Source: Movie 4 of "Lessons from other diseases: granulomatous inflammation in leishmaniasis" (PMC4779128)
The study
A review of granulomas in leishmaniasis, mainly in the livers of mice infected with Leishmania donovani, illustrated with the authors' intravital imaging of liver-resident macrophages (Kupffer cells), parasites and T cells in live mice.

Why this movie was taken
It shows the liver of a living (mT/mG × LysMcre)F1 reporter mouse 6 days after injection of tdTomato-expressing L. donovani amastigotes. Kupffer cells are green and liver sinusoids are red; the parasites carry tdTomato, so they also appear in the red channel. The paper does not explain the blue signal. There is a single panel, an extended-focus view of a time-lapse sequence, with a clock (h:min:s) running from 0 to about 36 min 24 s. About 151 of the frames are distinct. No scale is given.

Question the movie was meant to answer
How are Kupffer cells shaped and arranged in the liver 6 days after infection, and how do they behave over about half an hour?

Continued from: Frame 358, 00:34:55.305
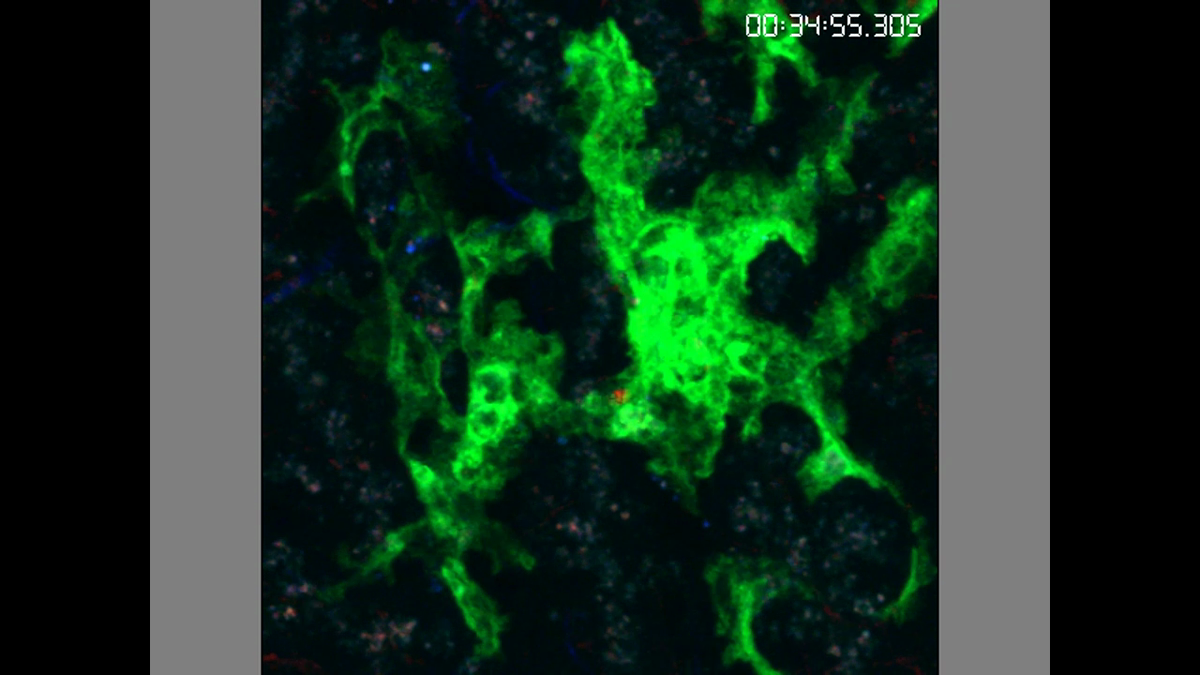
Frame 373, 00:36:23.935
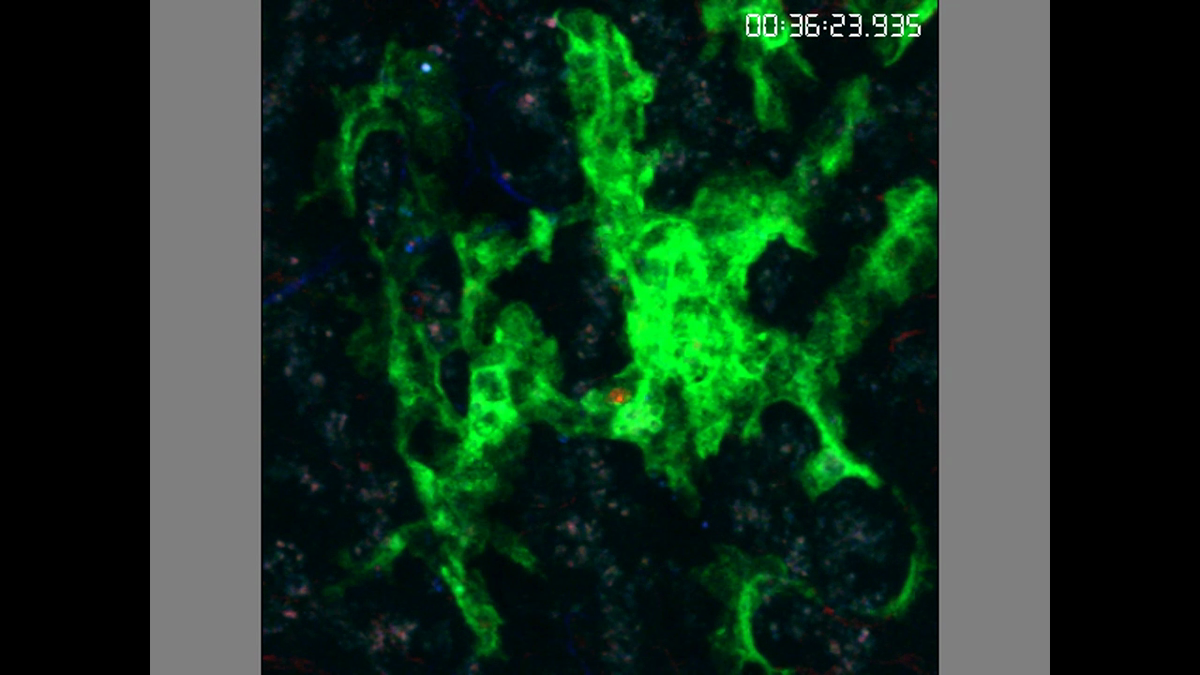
The macrophages finish as they began, with anchored bodies and restless edges. The assembly has stayed linked to the cell above for over six minutes, since about 30:02, although the link has thinned and thickened and narrows at its base towards the end, so even this contact or overlap may be temporary. The strand beyond the upper arm shrinks back towards a compact body beside the arm, keeping only a faint link.

Meanwhile, the elongated cell rounds up a smooth-rimmed lobe, and its band below the putative parasite becomes more continuous with the mass. One of its two GFP-poor bodies loses its clear outline, so my nucleus reading is weaker for that one. The small isolated cell flattens its broad lobe into a thin arc and side arm reaching around the dim hepatocyte profile.

The putative parasite's tdTomato dims around 35:10 and 35:40, then brightens in place, still short of its early intensity. Over 36 minutes, the assembly therefore holds its position while continually remodelling its periphery; neither parasite transfer nor cell fusion is shown, and the parasite's fate is unresolved.

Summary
Kupffer cells normally sit within liver sinusoids and take up particles from the blood, and *L. donovani* lives inside them. From 0:00, one large GFP-positive mass, probably several closely apposed macrophages, lies between sinusoids, with branched cells nearby and one probable parasite at its edge. The mass held its place for 36 minutes while its edges turned over within tens of seconds, as expected of actin-driven ruffling. Spikes, veils and rings interconverted, for example in the upper arm (5:24-7:35) and the lower assembly (17:06-20:46). The assembly and the macrophage above repeatedly joined and parted; the last join lasted over six minutes from 30:02. The elongated neighbour kept two thin processes toward the mass from the first frame and spread broad sheets after about 17:00. Two small GFP-positive cells, probably leukocytes, visited briefly (3:12-4:25 and 23:27). The parasite's tdTomato dropped sharply at 16:50-18:05, together with the host GFP over it, and then flickered in place at a lower level. Sinusoid tdTomato faded smoothly, to half by 3:25 and about an eighth by 13:00, while the walls stayed in place. This is probably bleaching, as other movies from the paper fade similarly. No parasite transfer or cell fusion was shown.

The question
The movie answers this partly. Kupffer cells are unevenly arranged at day 6: a dense, many-armed assembly lies among slender, branched cells that follow the sinusoids (0:00). Their bodies stay anchored while processes extend, fold and retract (compare 0:00, 6:37, 14:26 and 22:43), and by 36:24 processes lie close to the mass on several sides. This fits an early granuloma with active margins; at day 14 and later, *L. donovani* granuloma cores consist largely of Kupffer cells, many having moved in from nearby sinusoids (PMC2837408). No whole macrophage was seen to migrate into the mass here. The projection hides cell boundaries, so neither cell number nor contact is settled. LysM-Cre also marks neutrophils and most monocytes (PMC5705560), so not every GFP-positive cell is a Kupffer cell. Without an uninfected liver or other time points, neither the clustering nor the motility can be attributed to infection.

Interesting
First, small bright cells with dark, lobed interiors come and go: one crawls along the neighbouring macrophage for over a minute from 3:12, and another is seen only at 23:27. They are probably neutrophils or monocytes surveying the sinusoid. Confidence is high that they are separate cells, moderate for their identity. Labelling Ly6G and CCR2 or CX3CR1, with faster imaging, would identify them and show whether they pause at infected macrophages.

Second, the parasite's tdTomato and the overlying host GFP fall together within about 75 seconds, as a GFP-poor oval opens beside them (16:50-18:05). The host may have pulled the infected region out of the imaged depth, or the parasite may have been damaged. The coupled drop is clear; its cause is not. Deeper z-stacks with a parasite viability reporter would separate these.

Third, joins between the assembly and the cell above re-form repeatedly, then persist from 30:02. Stabilising adhesion could be one step in granuloma assembly. Repeated joining is clear, but true contact is uncertain. Multicolour macrophage labelling, with fast z-stacks and electron microscopy of the same site, could separate adhesion, overlap and fusion.

